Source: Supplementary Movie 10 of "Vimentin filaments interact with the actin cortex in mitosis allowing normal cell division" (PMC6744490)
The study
The authors express normal human vimentin, or vimentin shortened at its C-terminal tail, in cultured human cells and study how the protein is arranged in interphase and mitosis and how the cells divide.

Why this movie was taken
It is one of a series of live recordings of cells carrying tail deletions of different lengths. Here SW13 adrenal carcinoma cells (the vimentin-deficient SW13/cl.2 line, according to the figure legends) express vimentin(1-448), which lacks the last 18 of 466 residues. The plasmid makes untagged vimentin(1-448) and, separately, a red fluorescent protein, which is not displayed here. Green is most likely a small tracer amount of GFP-vimentin(1-448), as in the paper's other live recordings; grey is transmitted light (DIC). Single panel, overlay of both. The printed clock runs from 0 to about 6 h 45 min over 26 frames, about 16 min apart. No scale bar is visible in the frames.

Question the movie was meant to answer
How does a cell carrying this shortened vimentin go through mitosis, and where is the vimentin over time?

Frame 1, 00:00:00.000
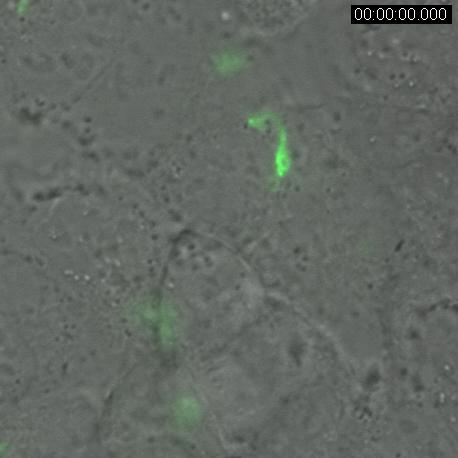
These SW13 cells lack their own vimentin, so any vimentin structure must be built from the introduced protein missing its last 18 residues. Vimentin normally pairs through its central rod, and the pairs assemble into tetramers and then filaments that spread from around the nucleus through the cytoplasm. In other cells, mitotic kinases such as CDK1, Plk1 and Aurora B phosphorylate mainly the head domain, and blocking this leaves a filament bridge between the daughters (PMC3861614). How far filaments come apart depends on cell type: in this SW13 line, full-length filaments survive mitosis but move out to the actin cortex, for which the tail matters, and vimentin(1-448) forms both extended filaments and curly bundles (PMC9235546). The experiment asks whether vimentin with a trimmed tail still rearranges, and whether the cell can divide around it.

At the start the cells are flat and spread in a crowded sheet, with thin margins and scattered dark granules. None is clearly rounded for mitosis, so the field looks to be in interphase. In the brightest cell, the tracer vimentin is gathered into a compact body with a small dim centre and a tapering, hooked extension, rather than an extended network. The hook may follow the edge of a nucleus, but nuclei are hard to make out here. Other cells hold fainter, blurred patches, probably from lower expression or lying out of focus. The signal alone cannot distinguish bundled filaments from non-filamentous aggregate.

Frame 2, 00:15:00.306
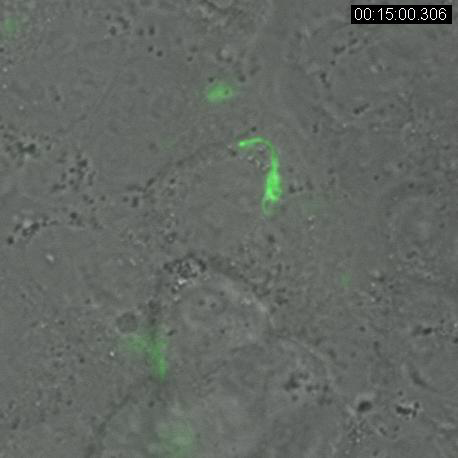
The brightest cell keeps its truncated vimentin in one coherent structure: after 15 minutes the body and hook have nearly the same outline, with no sign of breaking up or spreading into a network. The hook now resolves as a smooth, continuous cable that frays into the body, and the faint patch beyond the body appears as a small loop. Since granules and cell borders are sharper too, and the whole field has shifted, much of this gain probably comes from refocusing rather than new assembly.

The cable-and-loop form favours bundled filaments over a shapeless clump, although only higher resolution could prove it. Granules lie in the bend, and a faint boundary continues from the cable's tip around a smooth, granule-poor area. That could be a nucleus or a cell margin, so perinuclear placement remains a guess. The cells stay flat, with no rounding to suggest entry into mitosis.

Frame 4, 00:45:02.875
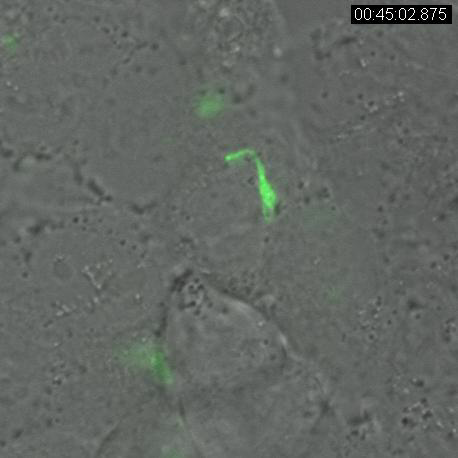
The vimentin(1-448) structure bends as one piece while staying intact, as expected of a cohesive bundle carried by a moving cytoplasm. Over 30 minutes its smooth arc sharpens into an elbow, the shaft straightens and the loop at the far end narrows, yet the cable neither breaks nor sends out branches. Motor pulling, actin flow or a shape change in whatever it lies against could all do this; some of the narrowing may be tilt or focus. Most granules have left the bend, so organelles there move more freely than the vimentin.

A faint boundary now runs on from both ends of the structure, enclosing the smooth area. This fits vimentin lying along the rim of a nucleus somewhat better than before, though a cell edge is still possible.

The neighbour below has gained steeper, more angular margins, probably by pulling in its edge and thickening, partly helped by focus. It is not round, and no cell shows clear mitotic entry.

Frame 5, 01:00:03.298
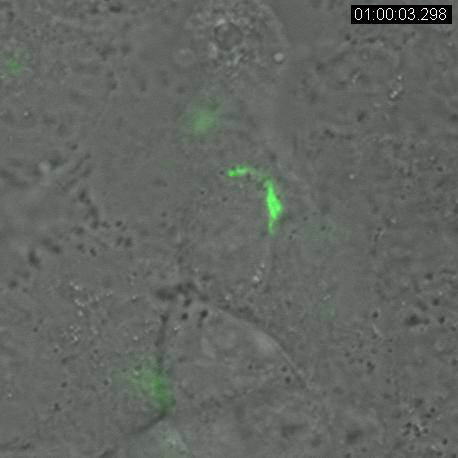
The vimentin(1-448) bundle is still being reshaped along the curved rim, and its weak point is now the bend. The sharp elbow has relaxed into a rounder arc, where the signal thins to a faint bridge between a lumpy tip segment and the dense body. The loop at the other end has closed into a single tapering tail. Bending with local stretching could thin the cable this way, but so could the bend tilting out of focus, so I would not call it severing. No diffuse haze or network appears around it, which argues against large-scale disassembly.

The boundary beyond the tail is clearer and curves on around the smooth area with a few granules beside it, so the vimentin does follow an existing surface, though whether of nucleus or cell is unresolved.

The neighbour's steep margins have softened and the granules at its apex have rearranged, so its apparent thickening was either brief or mainly focus. No cell has visibly rounded for mitosis.

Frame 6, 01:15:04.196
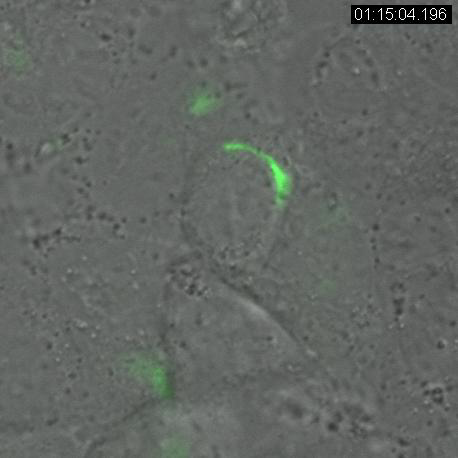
The vimentin(1-448) bundle now wraps the smooth area as one continuous arc. The stretch that had faded to a bridge is evenly lit again, so the earlier thinning was probably tilt or focus rather than the start of severing. The dense body still tapers into a fading tail, with no haze or fine network around it.

The smooth area has become a rounded compartment. Its rim can be followed from the tail down to a cluster of granules and faintly up the opposite side, with the vimentin pressed along one flank. It looks larger than the granule-ringed oval in a cell farther up, probably a nucleus, and granules seem to lie inside its lower end. Both tilt me toward a cell body starting to round, with vimentin pushed to its periphery, though a large nucleus remains possible. Sharper focus contributes to the clearer rim, and without visible chromosomes I would not call this mitosis yet.

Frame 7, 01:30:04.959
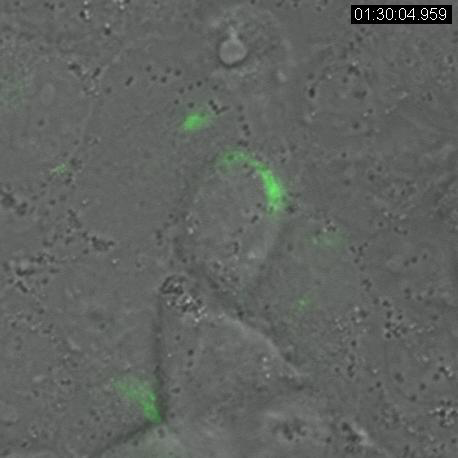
The vimentin(1-448) arc holds its place along the flank of the rounded compartment, but it now looks broader and more loosely packed. Its thin tip has become a soft patch around a dark spot, probably a granule or a gap between strands, and the dense body is dimmer at its peak and frayed at its lower end. Early loosening of the bundle could do this. However, granules across the field and the vimentin patches in neighbouring cells have sharpened, so the focal plane has probably moved. In that case the cable may be one slice of a deeper, curved sheet or cage.

Granules now appear scattered across the lower half of the compartment. This fits a cell body better than a bare nucleus, although granules lying above or below a nucleus would look the same. Its rim is no more distinct than before, so rounding has not clearly advanced, and I see no condensed chromosomes. A smooth round body with a short stalk stands out in the cell farther up; it may be a bleb or a vacuole.

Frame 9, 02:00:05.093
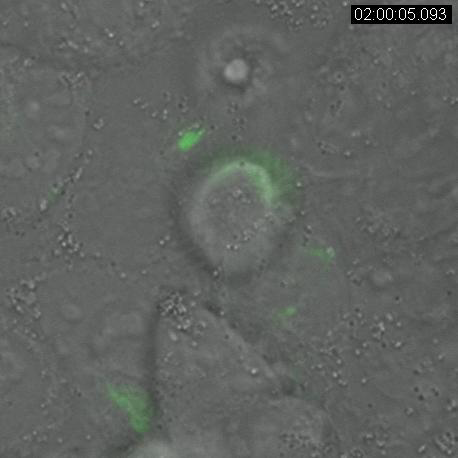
The cell carrying the vimentin(1-448) arc is now rounding up, most likely entering mitosis. Its left flank first steepened into a smooth, shaded edge while the arc stayed compact; in the last 15 minutes the body became a shorter, rounder dome with a bright shoulder and granules over its middle. In other cells, such rounding comes from loosened adhesions, cortical actomyosin tension and osmotic pressure. The outline now rising is therefore that of the cell body. The earlier granule-poor area may still have been its nucleus, with the margin since drawn in around it, because a flat neighbour's nucleus, marked by its nucleoli, is nearly as large.

The vimentin stays on the same side but has turned from a bright cable into a dim, broad crescent spilling beyond the shoulder. Vimentin patches in neighbouring cells remain compact, so uniform defocus cannot explain this. Either the rising cell has carried its bundle out of the focal plane, or mitotic phosphorylation has begun to loosen it; height alone could suffice. I see no chromosomes, so the mitotic stage is unknown.

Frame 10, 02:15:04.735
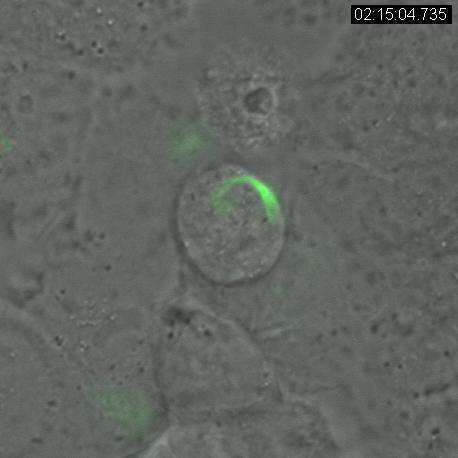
The cell has rounded up and still holds its vimentin(1-448) as one intact, dense bundle, so the dim crescent in the last frame was mostly the rising cell carrying it out of focus. The focal plane now sits higher, in the round cell: its outline is crisp while vimentin in the neighbours has blurred. The bundle's thick part runs just under the cortex on the same flank as before, and its thinner end hooks inward to a soft patch. That patch could be loosely packed strands or a part curving out of the plane.

The bundle has therefore survived rounding without wholesale disassembly, which weakens the idea that mitotic phosphorylation had already loosened it. Local remodelling or a small soluble pool could still escape detection. The hook may skirt the spindle or chromosome region, but that is a guess. The cytoplasm looks evenly granular with no clear nuclear outline, consistent with nuclear envelope breakdown, yet I see no metaphase plate or furrow, so the stage stays open.

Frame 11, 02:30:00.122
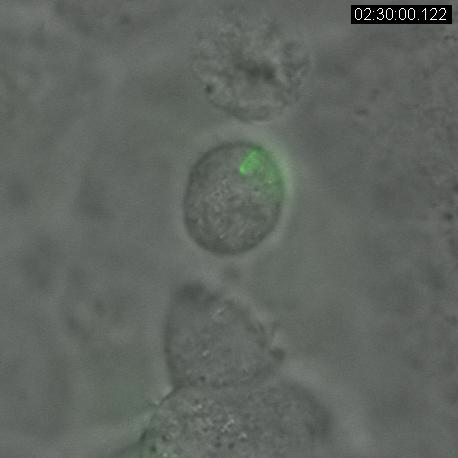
The rounded cell keeps its vimentin(1-448) on one flank beneath the cortex, with no sign yet of sharing it across the cytoplasm. The long arc is gone from view. In its place are a short, dense, sharp-edged piece reaching inward from the cortex and a dim haze spread along the same flank. The flat neighbours have blurred almost completely, so the focal plane now lies well above the sheet and probably cuts a different part of a curved bundle, with the haze as its out-of-focus remainder. Folding as the cell rounds, or partial loosening into short filaments, could look similar. The haze stays on that flank, which argues against a large, freely diffusing pool.

The cell is slightly oval, about 1.2 times as long as wide: its length has not changed and its width is a few percent less, so it has not lengthened as a cell in anaphase would. Rounding is probably still incomplete, or the higher slice cuts it differently. No metaphase plate or furrow is evident. The cells above and below also stand in this plane, so they are tall, but their irregular outlines do not establish mitosis.

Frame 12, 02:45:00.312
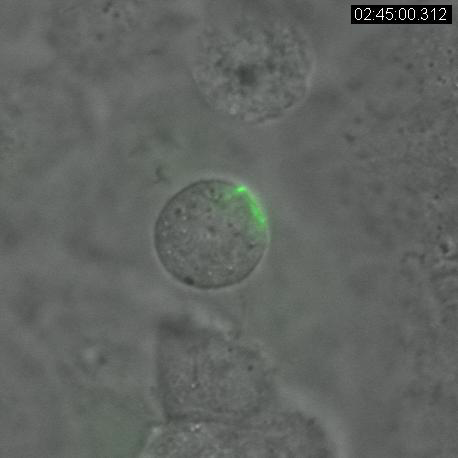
The rounded cell is now almost a perfect sphere, as expected when a tensed actomyosin cortex contains a pressurised cytoplasm, and its vimentin(1-448) lies as one compact band beneath that cortex. The band runs along the same flank as before, bends sharply at a bright tip, then fades inward as a faint fan. The short piece and haze of the last frame were therefore probably another slice of this bundle, and partial loosening now looks less likely. The weak signal inside the band may be out-of-focus strands or a thin sheet.

The cortex looks slightly flattened along the band, so a stiff bundle may be resisting full rounding there, but this is a guess. The gap to the cell above has widened, consistent with a loosely attached mitotic cell being shifted, although other cells have moved too. Granules are scattered throughout, with no nuclear outline, clear metaphase plate or furrow, so anaphase has not visibly begun.

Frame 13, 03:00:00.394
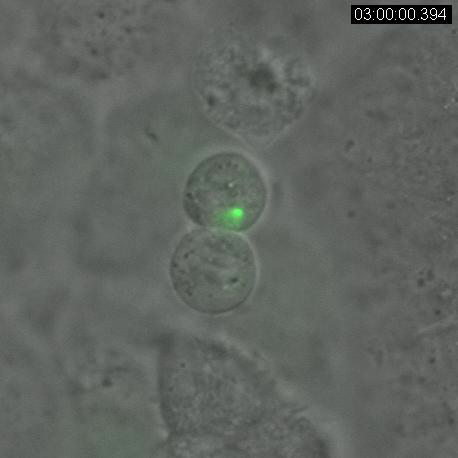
The cell has divided: within 15 minutes it passed through anaphase and furrowing, and two round daughters of nearly equal size now press together. Their diameters, about three quarters of the earlier sphere's, roughly match two halves of its volume, which confirms the mitosis I had inferred. In other cells, an actomyosin ring closes the furrow in minutes. A thin bridge probably still joins them, since abscission usually comes much later.

The vimentin(1-448) was not shared evenly. In this plane, all of the compact vimentin lies in the upper daughter, as a dense spot with a haze reaching the new boundary. The cortical band has therefore moved or folded inward, perhaps swept along by the furrow, though the cell may also have turned. The other daughter has only faint, diffuse patches, one beside the contact and one deeper inside. The first may be glow from its sister, but the second lies well away from the bright spot and is probably a small inherited share. No strand clearly crosses, so I cannot tell whether the furrow cut the bundle or it was displaced whole to one side; vimentin outside this plane could also be missed.

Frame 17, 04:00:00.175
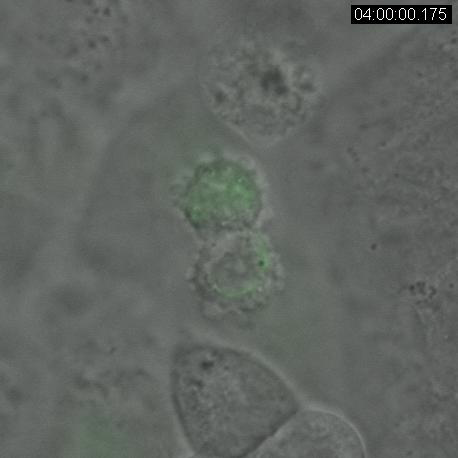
The two daughters have not respread an hour after dividing; instead both have covered themselves in blebs, and the upper one has lost sight of its compact vimentin(1-448) bundle. In companion recordings, daughters with full-length vimentin, and one pair with this same construct, were already flattening within 15 to 30 minutes, so these are unusually slow. The bundle was still dense under its cortex at 3:15 and faded to a weak patch by 3:30; since then a grainy haze fills most of the cell. The flat sheet stayed equally blurred throughout, so a change of focal height does not explain the loss. The peak fell by four fifths but the cell's summed signal only by about a quarter, so most of the vimentin is still there but spread out. Either the bundle has turned or sunk out of this slice, or it has partly dispersed into short or soluble forms.

The other daughter has inherited some vimentin too: faint strands appeared at 3:15, and now form a broken arc around a rounded centre, probably its reforming nucleus.

Blebs first roughened the lower daughter, then both by 3:45. In other cells, brief blebbing at mitotic exit is normal, but this persistence raises the possibility of stress or early apoptosis, in which caspases cleave vimentin. That remains a guess.

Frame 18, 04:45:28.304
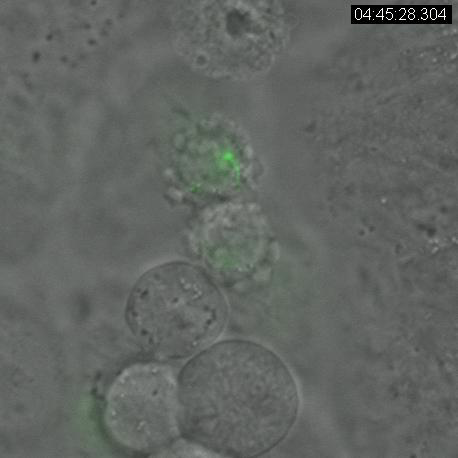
The upper daughter again shows a compact vimentin(1-448) structure after a 45-minute gap in the recording: a bright spot with a thin strand curving along the cell's flank, plus a small patch near its sister. The bundle therefore probably survived and lay outside the slice when only haze was visible, although reassembly from short forms within 45 minutes is also possible. The lower daughter's broken arc has become a dim, off-centre patch, through rearrangement or a different focal slice. It still holds much less vimentin: roughly a quarter of the pair's summed signal in this plane, and none of it compact.

Neither daughter has respread about 1 h 45 min after division, and their blebs are now larger and more distinct. Sustained cortical contractility with weak membrane–cortex attachment could do this. Stress or early apoptosis becomes more plausible, but neither cell has visibly fragmented.

Below them, neighbours now appear as smooth spheres, one with granules around a clearer centre. They could be entering mitosis, with a spindle excluding granules, or losing adhesion; no chromosomes or furrow settle it.

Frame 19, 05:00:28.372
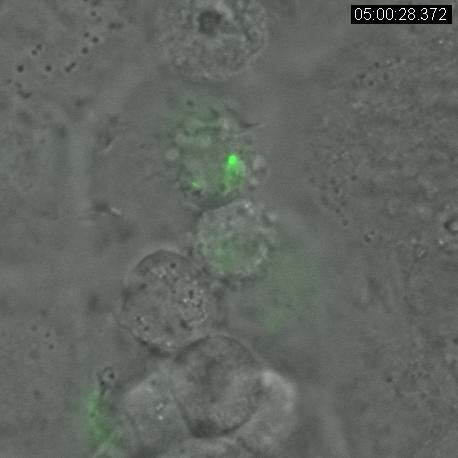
The upper daughter still holds most of the vimentin(1-448) as one compact mass: a dense, rounded spot with a broader, looser patch below it where the thin strand had been, plus a smaller piece toward its sister. These parts kept their positions for 15 minutes, so they are probably different slices of one folded bundle or persistent aggregates, and ongoing dispersal looks unlikely. The sharper granules and vimentin in flat neighbours show that the focal plane has dropped, which may explain some of the brightening. The lower daughter keeps only a dim, diffuse patch.

The lower daughter shows fewer, smaller blebs in this lower slice, but the upper one still carries rounded blebs on its outer flank and far side, so cortical contractility has not clearly eased. A fine, pointed process at the upper one's margin could be a basal fibre or a first re-adhesion. Neither has respread.

Among the smooth neighbours, the granular sphere has lost its clearer centre and become less round. The large sphere, seamless 15 minutes ago and only slightly wider than our mitotic cell was, has been replaced by a narrower body beside a pale lobe, and the two together span its former width. It has probably divided between frames, with one daughter lying higher, although no furrow or chromosomes were caught.

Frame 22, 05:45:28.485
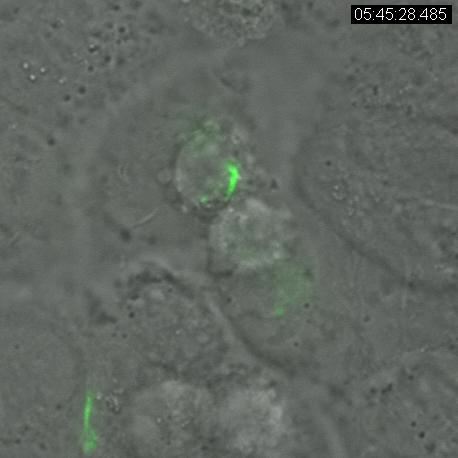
The upper daughter keeps most of its vimentin(1-448) as one stiff-looking bundle. The spot and looser patch of 45 minutes ago resolve step by step into a short curved rod beneath the cortex, with the small piece toward its sister still in place. This supports slices of one folded bundle over dispersal. Vimentin in a flat neighbour sharpens into a thin rod too, so a lower focal plane explains much of the gain. No interphase-like network has visibly regrown. The lower daughter's faint patch has nearly faded, but that cell has blurred and probably sits above this plane.

Both daughters remain round 2 h 45 min after division, and blebs still ringed the upper one at 5:30. Stress remains possible, without clear fragmentation.

The granular sphere beside them has lost its crisp edge and now looks flat and broad, with granules arched around a smoother area, perhaps a nucleus. It probably respread without dividing, although the lower focus exaggerates this. The two bodies that replaced the large sphere were similar-sized lobes with a sharp shared border at 5:15, which strengthens the case that it divided; both are now blurred above this plane.

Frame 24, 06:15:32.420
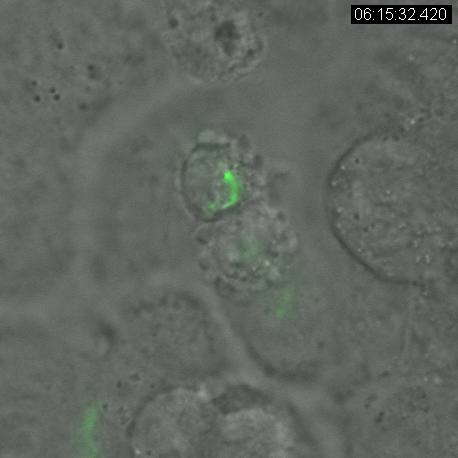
The upper daughter keeps its vimentin(1-448) as a persistent, coherent bundle. The short rod lengthens into a crescent by 6:00, and its lower end now curves along the contact side, almost joining the small piece near the sister. That favours one folded cable seen in successive slices. Flat neighbours' vimentin has blurred, so a higher focal plane may account for the apparent lengthening; slow bending could add to it.

The lower daughter, now in better focus, shows a dim central patch, so the vimentin I described as nearly faded was mostly out of plane. It still holds far less than its sister.

Small blebs encircle the lower daughter and cluster along the top and outer flank of the upper one. Neither has respread 3 h 15 min after division, so contractility remains high, whether from stress or failed re-adhesion.

A large neighbour beside them has drawn in its flat margin over two frames into a steep, smooth dome. This could be mitotic rounding, but no chromosomes are visible.

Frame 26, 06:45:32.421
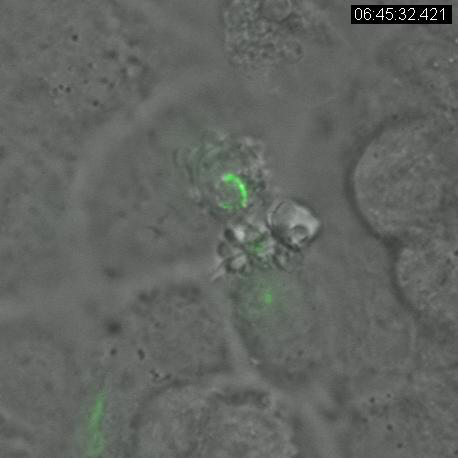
The lower daughter is now breaking down, most likely dying about 3½ hours after division. By 6:30 its rounded body had collapsed into a cluster of bulges, with one large, smooth balloon on its outer side; by 6:45 the balloon had shrunk into an angular, refractile body beside a knot of fragments. Apoptosis, with caspase-driven contraction and fragmentation, fits the sequence, though the ballooning could also mean membrane failure, and no death marker is shown. This strengthens the stress reading of the persistent blebs over simple failed re-adhesion. Death following a faulty mitosis is a leading possibility: the recording's own title calls the outcome mitotic catastrophe, a state that can end in either apoptosis or necrosis (PMC8656038). A chromosome error that would confirm it cannot be seen here.

The dying cell inherited less vimentin(1-448), so vimentin load alone does not explain its fate; light damage or transfection stress is also possible. Its small patch persists in the collapsed core. The upper daughter, still blebbing, keeps its bundle as a C-shaped arc around a round area, perhaps its nucleus.

The domed neighbour now shows a notch between two lobes, possibly a cleavage furrow or simply a border with another cell.

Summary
Vimentin(1-448) in this SW13 cell forms a coherent bundle rather than an extended network, and the bundle outlasts mitosis, but the division ends badly. From 0:00 to 1:30 the flat cell holds it as a hooked cable that bends without breaking and comes to lie along one flank. By 2:00 the cell is rounding, presumably through cortical actomyosin tension and loosened adhesion, and by 2:45 it is a near-perfect sphere with the bundle still beneath the cortex on that flank. Between 2:45 and 3:00 it divides into two similar-sized daughters. The upper one receives all of the compact vimentin; the lower one holds a diffuse share, roughly a quarter of the summed signal. A grainy haze replaces the bundle from 3:45 to 4:00 although the focal height had not changed, and a compact structure is visible again by 4:45, so the bundle probably turned or sank out of the slice, or partly dispersed for a time. Both daughters bleb and neither respreads. The lower one collapses by 6:30 and is fragmented at 6:45, probably dying, while the upper one keeps a C-shaped arc. A large neighbour probably also divided, between 4:45 and 5:15. Repeated focal shifts limit any reading of brightness or bundle shape.

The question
Partly answered. The cell can round up and complete furrowing while carrying compact vimentin(1-448): the bundle sits on one flank before rounding (1:15), persists in the rounded cell (2:15 to 2:45) and goes mostly to one daughter (3:00 onward). It is still there at 6:45, with no interphase-like network regrown. The recording's title calls the outcome mitotic catastrophe, which fits the failed recovery and death, but the faulty step in mitosis is not visible. In a companion recording, full-length vimentin spreads through the cytoplasm and along the cortex of the rounded cell, and the daughters flatten within 15 to 30 minutes. Published work on this line also finds full-length filaments preserved in mitosis and moved to the cortex (PMC9235546), so surviving mitosis is not itself abnormal; staying compact on one side is. Another cell with this same construct also passed its vimentin mainly to one daughter, yet both daughters flattened, so death is not inevitable. The movie does not show whether the furrow cut the bundle or displaced it, because anaphase falls between frames. Without chromosomes the mitotic stages are unknown, and abscission cannot be judged. With so few cells, the daughter's death cannot be attributed to the missing tail residues.

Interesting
Unequal inheritance. The off-centre bundle went mainly to one daughter, perhaps because a cohesive structure cannot be shared evenly when it lies to one side of the division plane. Aggresomes, compact protein inclusions caged by vimentin, likewise pass to one daughter in otherwise normal divisions (PMC1750924). I am fairly sure of the imbalance, but not of its cause. Fast z-stacks with labelled chromosomes and furrow, compared with full-length vimentin, would test this.

Failed recovery after division. Blebbing for about three hours, followed by collapse of the daughter with less vimentin, suggests stress or apoptosis after a faulty mitosis, so the amount inherited cannot by itself explain death. In fibroblasts and fibrosarcoma cells, vimentin near the cell edge suppresses blebbing (PMC10778383), so a cortex left bare by a compact bundle might bleb more; that is a guess. I am fairly confident the cell died, but not how. Labelled chromosomes, a caspase reporter and a membrane-integrity dye, with untransfected and low-light controls, would separate missegregation, apoptosis, membrane failure, transfection stress and light damage.

The late C-shaped arc. The surviving daughter's bundle curves around a round area, perhaps its nucleus, which could mean re-anchoring to the nuclear surface or simple packing in a small round cell. My confidence is low. A nuclear marker with z-stacks would locate it, and disrupting plectin or nesprin-3 would test the anchorage.

